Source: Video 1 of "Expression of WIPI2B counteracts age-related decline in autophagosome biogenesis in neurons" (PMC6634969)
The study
The authors culture dorsal root ganglion (DRG) neurons from mice of several ages for two days and film the far ends of their neurites by spinning-disk confocal microscopy, to follow how autophagosomes (membrane vesicles that enclose material for breakdown) are made.

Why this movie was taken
It follows an early and a later autophagy marker together in a distal neurite of a DRG neuron from an aged mouse (16-17 months). The mouse carries a GFP-LC3B transgene; LC3B (top panel; green in merge; the on-screen label reads "L3CB") marks autophagosome membranes above a diffuse cytoplasmic signal. The neuron was transfected with mCherry-ATG13 (middle panel; red in merge), part of the complex that starts autophagosome formation. Bottom panel: merge. Solid arrowheads track one punctum and hollow ones a second; their colour gives the authors' scoring of the channels. Frames are 3 s apart; the clock (min:s) runs from 00:00 to 05:00. Retrograde (towards the cell body) is right. Scale bar 2 µm.

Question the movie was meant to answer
How do the ATG13 and LC3B signals at individual puncta behave over time, and how do they relate to each other?

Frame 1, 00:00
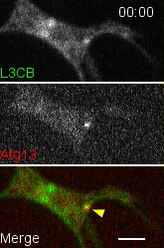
This is a distal neurite of an aged mouse's DRG neuron, the region where, in cultured neurons, most axonal autophagosomes are built before dynein carries them to the cell body (PMC9768381). From other work, ATG13 assembles with ULK1 and FIP200 beside the ER, close to ATG9 vesicles (PMC4987534), where the complex switches on local PI3P production. PI3P then recruits the machinery that couples LC3B to lipid on the expanding cup-shaped membrane (PMC8143212). ATG13 normally leaves within minutes, while LC3B stays as the membrane closes. Following both markers on one punctum therefore asks whether initiation is handed on to membrane growth, and how long each step lasts.

At the start, one initiation site is already active: ATG13 is concentrated into a compact spot near the cell edge, where the thin processes diverge from the broad part of the neurite. A small LC3B focus sits on the same spot, at about 2.4 times the cytoplasmic level, so some lipidated LC3B has probably arrived already; a single frame cannot say whether it is rising or falling. Further distally, LC3B is concentrated in a larger, rounded punctum and a more diffuse patch beside it, neither with a clear ATG13 spot. These could be later autophagosomes that have shed ATG13, although the patch may simply be thicker cytoplasm. Elsewhere both proteins are diffuse, a soluble pool available for recruitment.

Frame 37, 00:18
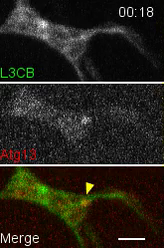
The initiation site is still engaged after 18 s, but it is not building membrane steadily: the small LC3B focus present at the start fades toward the cytoplasmic level by 00:09-00:12 and only partly returns at 00:18. ATG13 stays near where the process leaves the broad part of the neurite, shifting only slightly as the surrounding cell edge changes shape. It weakens at 00:09, is as strong as at the start by 00:15, and is broader at 00:18, so ATG13 is not clearly being lost. Because both markers dip around the same time, the small structure moving slightly in and out of focus is a likely cause; exchange with the soluble pool could add to it.

Further distally, the rounded LC3B punctum moved about 1 µm away from the cell body within 6 s, then drifted partway back. Such short, reversing motion suggests it has not begun sustained retrograde transport. The neighbouring patch briefly resolved into its own punctum before the two lay close together, making thicker cytoplasm a less likely explanation; fusion cannot be concluded.

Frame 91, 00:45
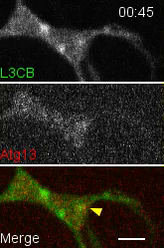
The initiation site keeps recruiting ATG13, while LC3B there comes and goes without a net gain. ATG13 became hard to pick out from the soluble pool around 00:27-00:30, was compact again by 00:36, then looked broader at 00:45. Because it came back at the same place, the dip probably reflects focus or noise rather than disassembly. LC3B was lost in the cytoplasm at 00:24-00:30, formed a faint focus at 00:36, weakened, and was distinct again at 00:45. That last focus is no brighter than those at 00:00 and 00:18, so it does not show a growing membrane. Lipidated LC3B may be present in a small amount throughout, on a structure that moves slightly in and out of focus.

The two distal LC3B puncta have separated, which argues against fusion. One stayed nearly in place; the other moved about 1.5 µm toward the cell body along the neurite edge, mostly in short steps, and then paused. It carries no clear ATG13, as expected of a later autophagosome, but such halting motion is not yet sustained retrograde transport.

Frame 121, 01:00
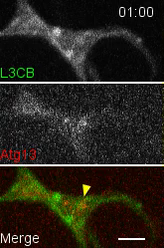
The initiation site still holds ATG13 but has not moved on to steady membrane growth. ATG13 was broad and grainy from 00:48 to 00:57, then compact again at 01:00 in nearly the same place. LC3B there faded back toward the cytoplasmic level after 00:48. Either little lipidated LC3B has accumulated, or the small structure drifts in and out of focus.

A second ATG13 spot now lies about 1 µm distal to the first, hinted at 00:54 and clear at 01:00, without matching LC3B. It could be a newly assembling initiation complex, but must persist to count.

The two ATG13-poor LC3B puncta crept 0.6-1 µm toward the cell body. At times they look ring-like, as expected for LC3B on an autophagosome's surface. Some of the drift is the neurite itself shifting, and it is much slower than typical dynein-driven transport.

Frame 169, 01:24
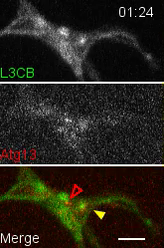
The first initiation site is now convincingly accumulating LC3B, so membrane growth is probably under way there while ATG13 is still present. LC3B was near the cytoplasmic level until about 01:15, formed a distinct focus at 01:18 and was a bright, compact punctum by 01:24. Its bright area also enlarges through these frames, which the earlier flickers did not do, as expected if lipidated LC3B is loading onto an expanding phagophore. ATG13 blurred into its pool around 01:06-01:15, sharpened beside LC3B at 01:18 and was broader at 01:24, so its loss is not established. One ATG13-poor LC3B punctum faded nearby around 01:12-01:15; I see no track linking it to this site, but a vesicle drifting into focus remains possible.

The second ATG13 spot is intermittent rather than gone: after fading at 01:03 it reappears faintly near its earlier position at 01:09 and 01:15-01:18, and is clear at 01:24, which strengthens the case for a new initiation complex. It abuts, rather than overlaps, the remaining ATG13-poor punctum, which crept about 0.6 µm toward the cell body after 01:15.

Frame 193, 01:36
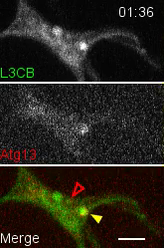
The first site is now building up LC3B while keeping its ATG13, so membrane growth is probably proceeding before the initiation complex has left. LC3B's peak dipped at 01:27, then rose through 01:30 and 01:33 to its brightest, most compact state yet at 01:36, while its bright area nearly doubled over the 12 s. A steady gain in area is hard to explain by focus alone, which supports real loading of LC3B. ATG13 also sharpened rather than fading, lying close beside LC3B at 01:30-01:33 and overlapping it at 01:36. It is brightest at its centre, so nothing shows how it is arranged on the membrane. The two markers shifted together by about 0.4 µm, as parts of one structure would.

The second ATG13 spot was strong at 01:27, weaker at 01:30 and hard to separate from the pool by 01:33-01:36, without gathering LC3B. It has flickered before, so this fading does not show that initiation has ended there. The neighbouring ATG13-poor punctum moved about 0.5 µm away from the cell body, leaving the spot behind, which supports their being separate structures.

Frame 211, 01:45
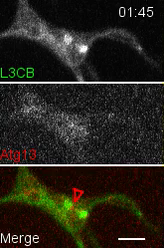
The first site now appears to be handing over: it loses its compact ATG13 while LC3B stays concentrated, as expected if the initiation complex disperses once LC3B is lipidated onto the membrane. ATG13 was still compact at 01:39, weaker and grainier at 01:42, and no longer distinct from the surrounding pool at 01:45. LC3B remains bright and sharp, so lost focus is a less likely cause than in earlier dips. The authors' arrowhead also ends here, but ATG13 has recovered before, so its absence must last.

The second ATG13 spot was faint at 01:39, distinct at 01:42 and weaker at 01:45, still without its own LC3B. Repeated, short-lived assembly at this place is possible, though noise limits this.

The ATG13-poor punctum moved about 0.9 µm toward the cell body between 01:42 and 01:45, partly with the shifting neurite. It now abuts this spot, so their proximity reflects the vesicle's arrival rather than LC3B recruitment.

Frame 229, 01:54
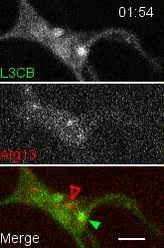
The first site now looks mostly past initiation: LC3B stays concentrated on one rounded structure, while ATG13 has not regained the compact spot it had at 01:36-01:39. The LC3B-bright area, which enlarged from 01:18 to 01:42, no longer increases, so loading of LC3B seems to level off about when ATG13 leaves. The authors score the site as LC3B-only from 01:48. The handover may still be incomplete, because weak ATG13 signal lies near LC3B at 01:48 and overlaps it at 01:54. This could be residual complex on the membrane or noise in the soluble pool.

The second ATG13 spot is now a stronger candidate initiation site. It remains detectable from 01:45 onward, shifts only about 0.2 µm and is compact by 01:54, yet has no matching LC3B. The neighbouring ATG13-poor LC3B punctum moves about 0.9 µm away from the cell body, mostly after 01:51, leaving the spot behind. Their separation confirms that they are distinct structures and shows that the vesicle is still moving back and forth.

Two small ATG13 foci further distally at 01:54 could be new complexes, but one frame is not enough.

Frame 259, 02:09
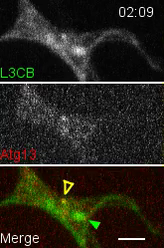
The second ATG13 site now appears to be starting the step the first site went through earlier: LC3B is arriving while ATG13 is still there. It had no LC3B of its own at 01:54. A small LC3B focus overlaps it at 02:00, when the authors begin scoring both markers, dims at 02:03, then is distinct at 02:06 and 02:09. LC3B flickered at the first site before it built up, so this is probably early lipidation, not yet steady growth. The older ATG13-poor punctum does not explain it, because that vesicle stays a separate object, moving about 0.6-0.7 µm away from the cell body and ending about 1 µm distal to the site. ATG13 and LC3B shift distally together by a few tenths of a micrometre, partly with the changing neurite edge.

The first site keeps its LC3B without regaining a compact ATG13 spot, which strengthens the handover reading. Its LC3B looks broader and dimmer from 02:03, perhaps through focus.

The two distal ATG13 foci did not persist as clear spots.

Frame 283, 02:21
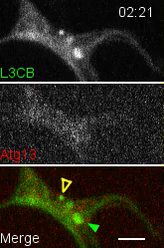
The second site keeps gathering LC3B on a small, sharp punctum while its ATG13 falls into the soluble pool. LC3B brightens at 02:12, blurs at 02:15 and is sharp again at 02:18-02:21. ATG13 is already fainter at 02:12 and cannot be separated from the pool by 02:18-02:21. LC3B stays sharp, so lost focus is a less likely cause. This could be the start of a handover, but ATG13 has faded and returned at both sites, and the authors still score both markers, so a dip of a few frames is not evidence that the complex has left. The punctum ends at the very cell edge, having shifted about 0.3 µm.

A dimmer LC3B streak beside it resolves into a separate focus by 02:21, without clear ATG13; its origin is uncertain.

The first site's LC3B is compact and bright again, so its earlier dimming was probably focus rather than loss. ATG13 there is only diffuse, consistent with completed handover. The older ATG13-poor punctum blurs into the distal cytoplasm and can no longer be followed.

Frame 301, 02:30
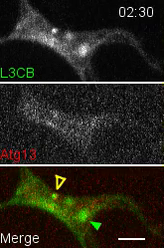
The second site has not finished handing over: its LC3B punctum keeps a small amount of ATG13, so the initiation complex still overlaps the growing membrane. ATG13 reappears faintly there at 02:24 and remains weak but detectable through 02:30. The dip just before was therefore not a lasting loss, whether the complex briefly thinned out or only fell below the noise. LC3B stays small and sharp, without clear further gain, as the punctum creeps about 0.5 µm distally along the cell edge.

The first site remains LC3B-only, now about 45 s after its ATG13 spot was lost, so this handover looks lasting. Its LC3B becomes broader and less sharp, from expansion or focus, and shifts about 0.5 µm toward the cell body, partly with the changing neurite; this is not yet sustained transport.

The focus between the sites persists without clear ATG13. Further distally, LC3B and ATG13 brighten together in patches at 02:27 and 02:30, at different places; thicker cytoplasm could explain both.

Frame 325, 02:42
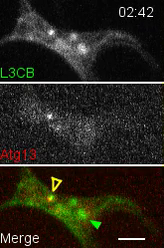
The second site has re-engaged its initiation machinery, and its membrane starts to grow: ATG13 returns as a compact spot while LC3B stays on the same punctum and spreads. ATG13 is distinct at 02:33, weaker at 02:36, broader at 02:39 and strongest at 02:42. The LC3B-bright area, small and steady until 02:33, roughly doubles by 02:36-02:42, as expected if lipidated LC3B is loading onto an expanding phagophore. The rebound probably reflects fresh recruitment or complex that fluctuates on the membrane. Focus may add to it, but LC3B was already sharp at 02:30 while ATG13 was weak. ATG13 lies on the cell-body side of LC3B at 02:33 and the distal side at 02:42, but the channels are offset by about 0.1 µm and the punctum is moving, so neither side can be assigned.

The first site remains LC3B-only almost a minute after losing ATG13 and barely moves. The ATG13-poor focus between the sites becomes rounder and creeps about 0.35 µm toward the cell body, away from the second site, confirming that it is separate.

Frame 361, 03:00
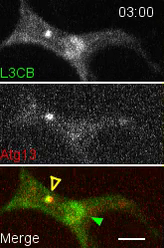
The second site has entered a phase like the first site's at 01:36, with LC3B building up while the initiation complex is still strongly engaged. ATG13 stays on the punctum throughout, broader and weaker from 02:45 to 02:51, then compact and at its brightest from 02:54 to 03:00. The LC3B-bright area rises by more than half between 02:42 and 02:57, then is unchanged at 03:00, so the phagophore is probably expanding for most of this time. Its brightest part saturates the display, so only its extent can be followed. ATG13 appears slightly toward the cell-body side of LC3B, but by no more than the diffuse pools are offset between the two channels, so the complex need not occupy one part of the membrane. The site shifts only a few tenths of a micrometre.

The first site's LC3B and the neighbouring focus lose their outlines from 02:51 and blend into a broad LC3B-rich patch as the junction of the processes rounds up. Crowding, thicker cytoplasm or defocus could explain this; fusion or loss cannot be concluded.

A faint ATG13 patch without matching LC3B lies in the process toward the cell body, too diffuse to call an initiation site.

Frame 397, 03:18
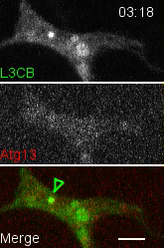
The second site has now made the handover: the initiation complex leaves while LC3B stays on the membrane, as at the first site. ATG13 is compact and bright through 03:06, drops to about two-thirds of that at 03:09 and 03:12, when it is still a clear spot, falls to about one-third at 03:15, when the authors first score LC3B only, and cannot be separated from the pool at 03:18. LC3B remains sharp and covers the same area, so defocus is unlikely. ATG13's final loss thus takes about 10-12 s, after some 50 s of continuous overlap, which is more like coordinated release than slow dilution. It must stay absent, given the earlier rebound. The LC3B-bright area stopped increasing by about 02:57, before ATG13 began to fall, so loading of LC3B seems to level off first. The punctum shifts only about 0.2 µm, so transport has not begun.

The LC3B-rich patch at the junction resolves by 03:18 into a small focus and a larger rounded structure. This argues against complete fusion, but I cannot tell which derives from the first site. LC3B and ATG13 also brighten together in the neighbouring process at 03:18, perhaps just thicker cytoplasm.

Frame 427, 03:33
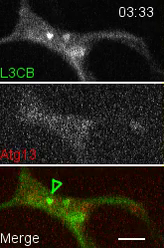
The second site's handover is holding: its LC3B punctum stays bright and compact while ATG13 forms no spot there from 03:18 to 03:33, longer than the final loss itself took. Without a rebound like the one at 02:33-02:42, the initiation complex has probably left, although a trace could remain below the noise. The LC3B-bright area is about what it has been since 02:57, so membrane growth has probably levelled off, but the punctum's centre saturates the display and closure cannot be seen. The punctum moves only about 0.1 µm.

The two LC3B structures at the junction stay separate and lack clear ATG13. Both shift about 0.5 µm distally as the cell edge retracts around them, and the larger flattens by 03:33, so the narrowing neurite is probably carrying and squeezing them.

In the process toward the cell body, the ATG13 patch persists and moves about 1 µm retrogradely, mostly by 03:21. Having no matching LC3B argues against thicker cytoplasm; it could be a mobile ATG13 assembly, but remains too diffuse to call an initiation site.

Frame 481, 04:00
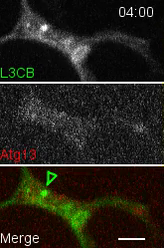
The second site's handover now looks lasting: LC3B stays concentrated on its membrane about 45 s after ATG13 became undetectable, with no compact ATG13 returning as it did at 02:33-02:42. The LC3B punctum keeps the same extent, apart from a single larger frame at 03:54, so membrane growth has not resumed. It creeps about 0.8 µm away from the cell body by 03:54, then slips slightly back. The neighbouring edge moves less than this, so it is not simply carried by the neurite, but sustained retrograde transport has not begun.

At the junction, the smaller LC3B focus becomes diffuse by 03:42 and lies closer to the larger structure, which changes shape repeatedly. Two lobes remain at 04:00, so fusion is not shown.

A faint LC3B focus appears distally from 03:51 without a clear ATG13 match. Toward the cell body, the ATG13 patch persists nearly in place and is more compact at 04:00 without LC3B, making it a stronger, still unproven, candidate initiation site.

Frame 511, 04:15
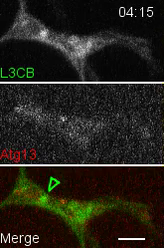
The neurite appears to be assembling a third initiation complex while the second site stays past its own initiation. ATG13 gathers at the cell edge about 1.5 µm toward the cell body from that site, recurring in nearly the same place from 04:03 and sharpening into a compact spot by 04:15. It has no matching LC3B, so this resembles the second site before lipidation began, but its earlier signal is faint and it must persist.

The second site's punctum remains LC3B-only a minute after losing ATG13, strengthening the lasting handover. Its LC3B looks dimmer and less sharp at 04:15, more likely from focus than membrane loss. It shifts about 0.45 µm inward as the adjacent cell edge moves the same way, so sustained retrograde transport has not begun.

At the junction, the smaller LC3B focus is distinct at 04:03, then blends into a broad patch as the neurite reshapes; fusion cannot be judged. The ATG13 patch toward the cell body fluctuates, becoming diffuse by 04:15 without LC3B, which weakens its case as an initiation site.

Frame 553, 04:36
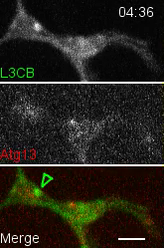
The third initiation complex is now established. ATG13 holds a spot at the same cell edge in every frame since 04:15, broader at 04:21-04:24 and bright and compact at 04:27, so it is not noise. LC3B forms no distinct punctum there. A slight overlap at 04:30 is not sustained, so lipidation has not clearly begun, much as at the second site before 02:00. The complex drifts steadily about 0.7 µm toward the cell body.

The second site's membrane remains LC3B-only about 80 s after ATG13 was lost. Its punctum is dimmest at 04:18-04:24 and only partly sharpens again by 04:36, staying below its peak level before 04:00. Its summed LC3B changes much less than its peak, so the signal is mainly more spread out, from focus or a change in the structure's shape, rather than lost. It moves about 0.7 µm away from the cell body, mostly after 04:27. The neurite thins between these two structures, so cytoplasm shifting in opposite directions may carry them apart; neither motion yet suggests sustained transport.

At the junction, LC3B stays diffuse, leaving the first site's autophagosome untraceable. The ATG13 patch toward the cell body remains diffuse.

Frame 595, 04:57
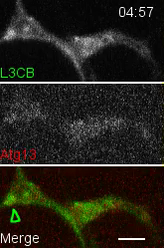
The third site may now be starting its LC3B step. ATG13 fluctuates but is bright and compact again at 04:48. LC3B is faintly raised there at 04:48, and from 04:51 a small LC3B focus sits on the complex at the same cell edge as ATG13 weakens. Both are still present at 04:54; at 04:57 LC3B remains while ATG13 is hard to separate from the pool. This order fits lipidation beginning, but it cannot show a handover, since ATG13 has rebounded and LC3B has flickered at the earlier sites.

The second site's punctum stays sharp until 04:42, then broadens and moves deeper into the distal neurite by 04:48. The authors then follow LC3B at the lower edge, about 2 µm farther from the cell body than at 04:36. However, a separate LC3B focus was already there at 04:45, and a dimmer one persists near the punctum's 04:48 position, so identity is uncertain. Faint ATG13 near the tracked patch forms no spot, so re-initiation is not shown. Neither candidate has begun sustained retrograde transport.

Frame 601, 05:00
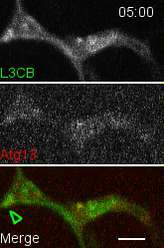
The third site still holds its initiation complex as LC3B arrives: at 05:00 a small ATG13 spot overlaps a distinct LC3B focus at the same cell edge. ATG13's faintness at 04:57 was therefore not a handover. LC3B has now marked this place for four frames in a row, which favours early lipidation, but the movie ends before steady growth can be shown. The larger LC3B-rich mass beside it shifts about 0.5 µm toward the cell body, leaving the focus easier to resolve, so part of that clarity comes from cytoplasm moving away.

The LC3B patch the authors follow as the second punctum barely moves and has only grainy ATG13, so its identity remains uncertain.

Across five minutes, two sites shared the later part of one sequence: fluctuating ATG13, LC3B enlarging over roughly 25 s while ATG13 was present, then ATG13 lost within about 10 s while LC3B stayed. Only the second and third sites show ATG13 before any LC3B, because the first already carried both at the start. This aged neurite can thus pass from initiation to LC3B-positive membrane; closure and sustained retrograde transport were not seen.

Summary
Distal neurites build autophagosomes locally (PMC9768381). From other work, the ATG13-containing complex initiates them beside the ER (PMC4987534), then lipidated LC3B marks the expanding membrane and ATG13 leaves. This aged neurite ran through the later part of that sequence twice. The first site held ATG13 and a small LC3B focus at 00:00; LC3B then flickered until about 01:15 and enlarged from 01:18 to 01:42, while ATG13 lost its compact spot between 01:39 and 01:45. The second site showed intermittent ATG13 from about 00:54 and a small LC3B focus from 02:00. LC3B enlarged from 02:33 to about 02:57 as ATG13 rebounded, and ATG13 was lost between 03:06 and 03:18. A third complex appeared from 04:03 and had a matching LC3B focus from about 04:51. LC3B puncta that lacked ATG13 from the start, probably made earlier, moved back and forth. The neurite reshaped throughout, and the first site's autophagosome became untraceable after about 02:51. I saw neither membrane closure nor sustained retrograde transport.

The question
The movie answers it partly, and fairly clearly for order. ATG13 comes before strong LC3B enrichment, overlaps it, then leaves while LC3B remains. The second site shows this best: ATG13 without its own LC3B (01:54), both (02:00-03:12, with a dip at 02:18-02:21), LC3B only (03:18-04:36). The first agrees (01:36 against 01:48-02:30), but its start predates the movie. Continuous clear overlap lasted about 25 s and 50 s, and the final ATG13 loss about 10 s. ATG13 fluctuates before leaving, so a dip is not a handover (02:21, then 02:42). The order is not automatic: in the companion movie of a stalled event, also from an aged mouse, ATG13 spots are seen over nine minutes without LC3B enrichment. Two completed events, noisy ATG13, a saturated LC3B peak, shifting focus and uncertain identity late on leave durations approximate; one aged neuron says nothing about age.

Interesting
1. ATG13 rebounds on an LC3B-bearing punctum (02:33-02:42), just as LC3B begins to enlarge. The complex may exchange until a switch releases it, or nucleate again on the same cargo, as proposed for repeated ATG13 arrivals in mitophagy (PMC8143212). Moderately sure of the rebound, less of the cause. Test by photobleaching ATG13 with a cargo marker present.

2. LC3B stops enlarging about when ATG13 leaves at the first site (01:42) and some 10 s before it starts to fall at the second (02:57, then 03:06). A membrane that is full enough may release the complex, or both may follow one upstream signal. Low to moderate confidence from two events. Test with unsaturated LC3B imaging, and by asking whether ATG13 lingers when lipidation is blocked.

3. The third complex assembles within about 0.5 µm of where the second stood some two minutes earlier. A lasting ER or ATG9-rich domain (PMC4987534) may favour initiation there, or chance in a small, reshaping neurite. Low confidence. Test by mapping many sites against ER and ATG9 markers, compared with random positions.

